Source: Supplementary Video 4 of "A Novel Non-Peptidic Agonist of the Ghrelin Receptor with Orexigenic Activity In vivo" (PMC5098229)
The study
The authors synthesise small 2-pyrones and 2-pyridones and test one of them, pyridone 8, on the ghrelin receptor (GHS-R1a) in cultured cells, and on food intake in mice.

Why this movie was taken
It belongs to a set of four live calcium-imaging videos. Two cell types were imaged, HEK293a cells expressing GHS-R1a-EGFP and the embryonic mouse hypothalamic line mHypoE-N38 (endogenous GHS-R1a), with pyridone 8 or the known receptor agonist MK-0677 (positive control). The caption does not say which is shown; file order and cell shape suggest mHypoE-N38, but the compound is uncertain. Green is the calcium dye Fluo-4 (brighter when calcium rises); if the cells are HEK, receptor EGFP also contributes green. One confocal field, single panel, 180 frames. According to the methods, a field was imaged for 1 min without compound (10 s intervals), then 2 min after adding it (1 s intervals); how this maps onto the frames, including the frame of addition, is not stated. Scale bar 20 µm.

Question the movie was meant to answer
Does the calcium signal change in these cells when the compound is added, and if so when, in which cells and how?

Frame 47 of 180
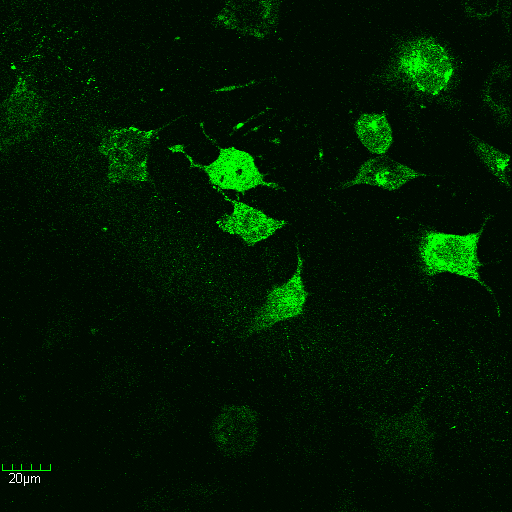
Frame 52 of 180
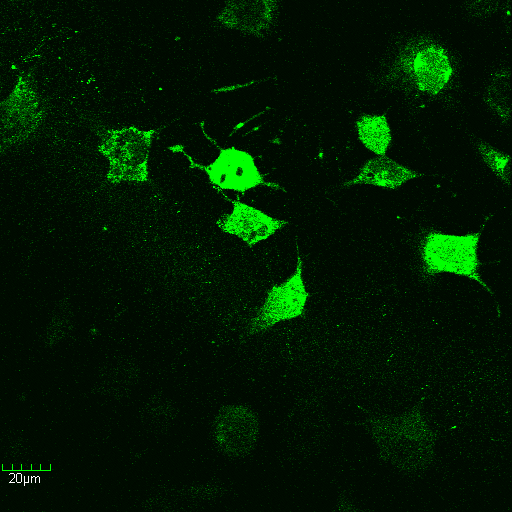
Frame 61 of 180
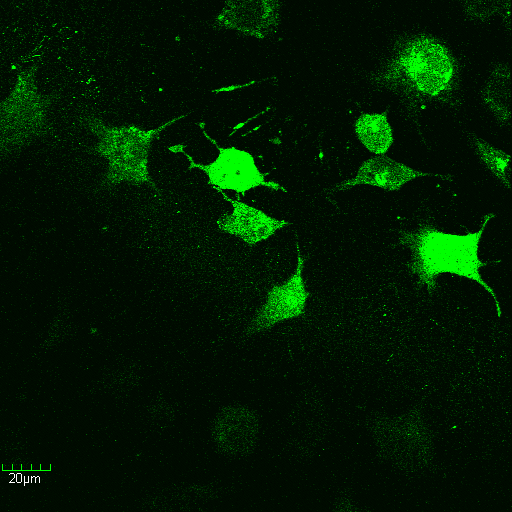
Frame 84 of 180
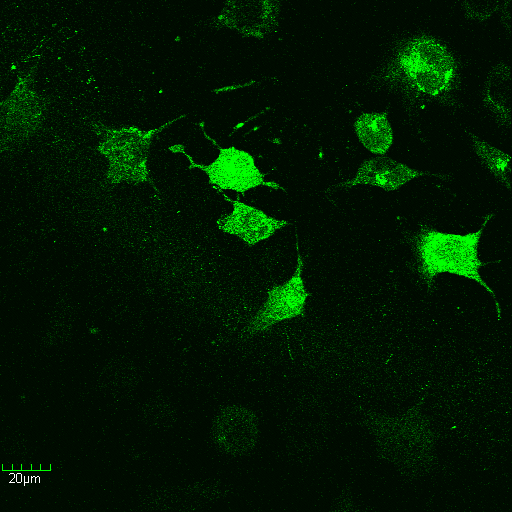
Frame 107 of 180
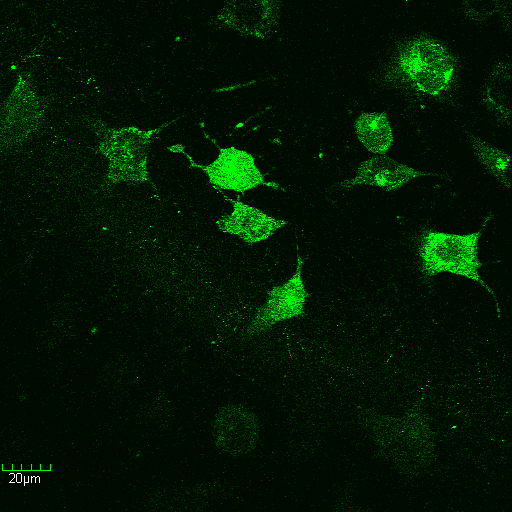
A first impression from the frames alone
Two calcium rises, each coinciding with or following the same kind of focal displacement. Seen: at about 42-47 and again at 137-139 the optical section shifts in the same way. The central cell's same two dark compartments appear, the round cell loses its haze, and upper-right specks dim while left ones brighten. A shared Fluo-4 rise follows about five frames after the first shift and overlaps or follows the second. The first rise decays over tens of frames; the second saturates most cells and lasts. Inference: the matching displacement suggests two similar manipulations of the dish, such as two additions, a wash then compound, or compound then a calibration ionophore. The described protocol has one addition. The first transient could be a mechanical, osmotic or vehicle response and the second the drug response, or the reverse. If only one addition was made, one rise is spontaneous or mechanically triggered.

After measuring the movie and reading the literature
Two calcium rises, each after a focus jump
In this single recording meant to show one drug response, the calcium signal rises twice, first weakly and reversibly and then strongly and lastingly, after two sudden shifts in focus (about six frames before the first rise and one to three frames before the second), so the movie alone cannot say which rise, if either, is due to the drug.

What decides the cause is missing: no addition log, frame times, vehicle-only or antagonist movie. What follows is one field of 11 measured cells.

The calcium signal rises twice. It starts at frame 48 in 9 of 11 cells (all by 51), peaks near 62 and fades over about 40 frames. It starts again at 138-139 in 10 of 11, becomes much larger and stays.

Off-cell specks and a diagonal glow, read as where a tilted plane meets the glass, show two abrupt field-wide focus shifts, at 42-43 and 137-138. They are the two largest steps among 169 specks well away from cells. The glow moves the same way both times. The shifts are not replicas: their speck patterns agree poorly (rho 0.29) and the second is larger. The first rise follows its shift by about six frames, the second by one to three.

The first reader used two dark holes in the central cell as a sign of the displacement. They do recur at the same positions, but at 47-48, with calcium onset, not at 42. At that moment specks more than 15 pixels from cells do not change, although they respond at 43 and 138; only specks close to upper-right cells dim. The holes and lost halo, clear in 2 of 11 cells, are therefore more likely a local change of those cells. A small tilt is not excluded.

Focus alone does not explain the rises. With the glow at equal position the first is still 1.29 fold, and with a rougher match the second about 2.05 fold, 11 of 11 cells up each time. Focus does distort single cells, about 0.9 to 1.5 fold at frame 42, and late values are clipped.

Comb jitter at frame 45 and small nudges at 38 suggest handling. I infer two manipulations at about 60%. Against this, Methods describe one addition, frame 42 may be a refocus after drift, and a nudge at 129 had no prompt effect. Which shift, if either, brought the compound is unknown.

Of three other movies none has two shift-linked rises. Video 1 has a jump just before a rise but refocuses with it; Video 2 jumps twice without a prompt rise; Video 3 rises without a jump.

The paper shows averaged bars in Figure 5 and no time course; I found no mention of two rises or focus shifts, and the SI PDF was unavailable. Mechanical calcium rises (PMC12451003) and axial-motion artefacts (PMC7318612) are known. This is a new case of a known problem, useful as a caution about the baseline.

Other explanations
(1) One addition only: the first shift was a refocus or bump and the first rise mechanical or spontaneous; about 30%. For: Methods, drift correction at 42. Against: comb jitter at 45 and near-simultaneous onset in 11 of 11 cells by frame 51.
(2) Both rises are only focus artefacts; under 5%. Against: focus-matched folds 1.29 and about 2.05, 11 of 11 cells up. For: single cells change up to 1.5 fold at 42, and the second match is imperfect.
(3) Gain or laser change; under 3%. Noise slope 18-24 with no matching step; at 138 specks dim while cells brighten.
(4) The holes and halo are a second focal tilt pivoting so that only the upper right moves; about 30% for that feature. For: only right/top near-cell specks dim at 48. Against: right/top specks more than 15 px away (n=28) do not change, yet they respond at 43 and 138. Haze up to 35-80 px fell slightly at 48 (-0.12, about 1 SD), so a small tilt is not excluded.
(5) Spontaneous synchronous activity coinciding with shifts by chance; about 10%, since the 6-frame lag loosens the first coincidence.

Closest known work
Nearest opened: PMC12451003 (passages): poke and flow shear evoke transient calcium rises in brain endothelial cells via Piezo1/TRPV4. Same kind of possible cause as the first rise; differs in cell type, ratiometric dye and controlled stimulus. PMC7318612 (passages): axial motion changes calcium-reporter signals and must be corrected; same artefact class, in vivo. PMC6032407 (passages): same group's confocal protocol with N38/HEK and MK-0677; increases vs baseline only; no focus control or double rise in the passages read. PMC5098229 (opened): the source. Search abstracts only: PMC6297820, PMC4393204. Left as new: only the measurement that this particular video holds two rises and two focus shifts.

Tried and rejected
My own earlier reading that 47-48 was a second focus sub-step: rejected by the distance test. Speck-pattern match as proof of identical displacement: failed, rho 0.29; the 284-speck change at 48 (rms 0.137) is also inside the control maximum (0.141). Duplicate frames: none. Gain change: no matching step. First hole mask picked the wrong region, replaced by measured minima. Row-jitter index ranks frame 45 first but missed 129. Naming the compound from fold size: rejected, since folds depend on focus, clipping and baseline; in Video 1 the peak is 2.4 times the in-focus baseline but about 9 times the defocused frames before the jump (offset-sensitive).

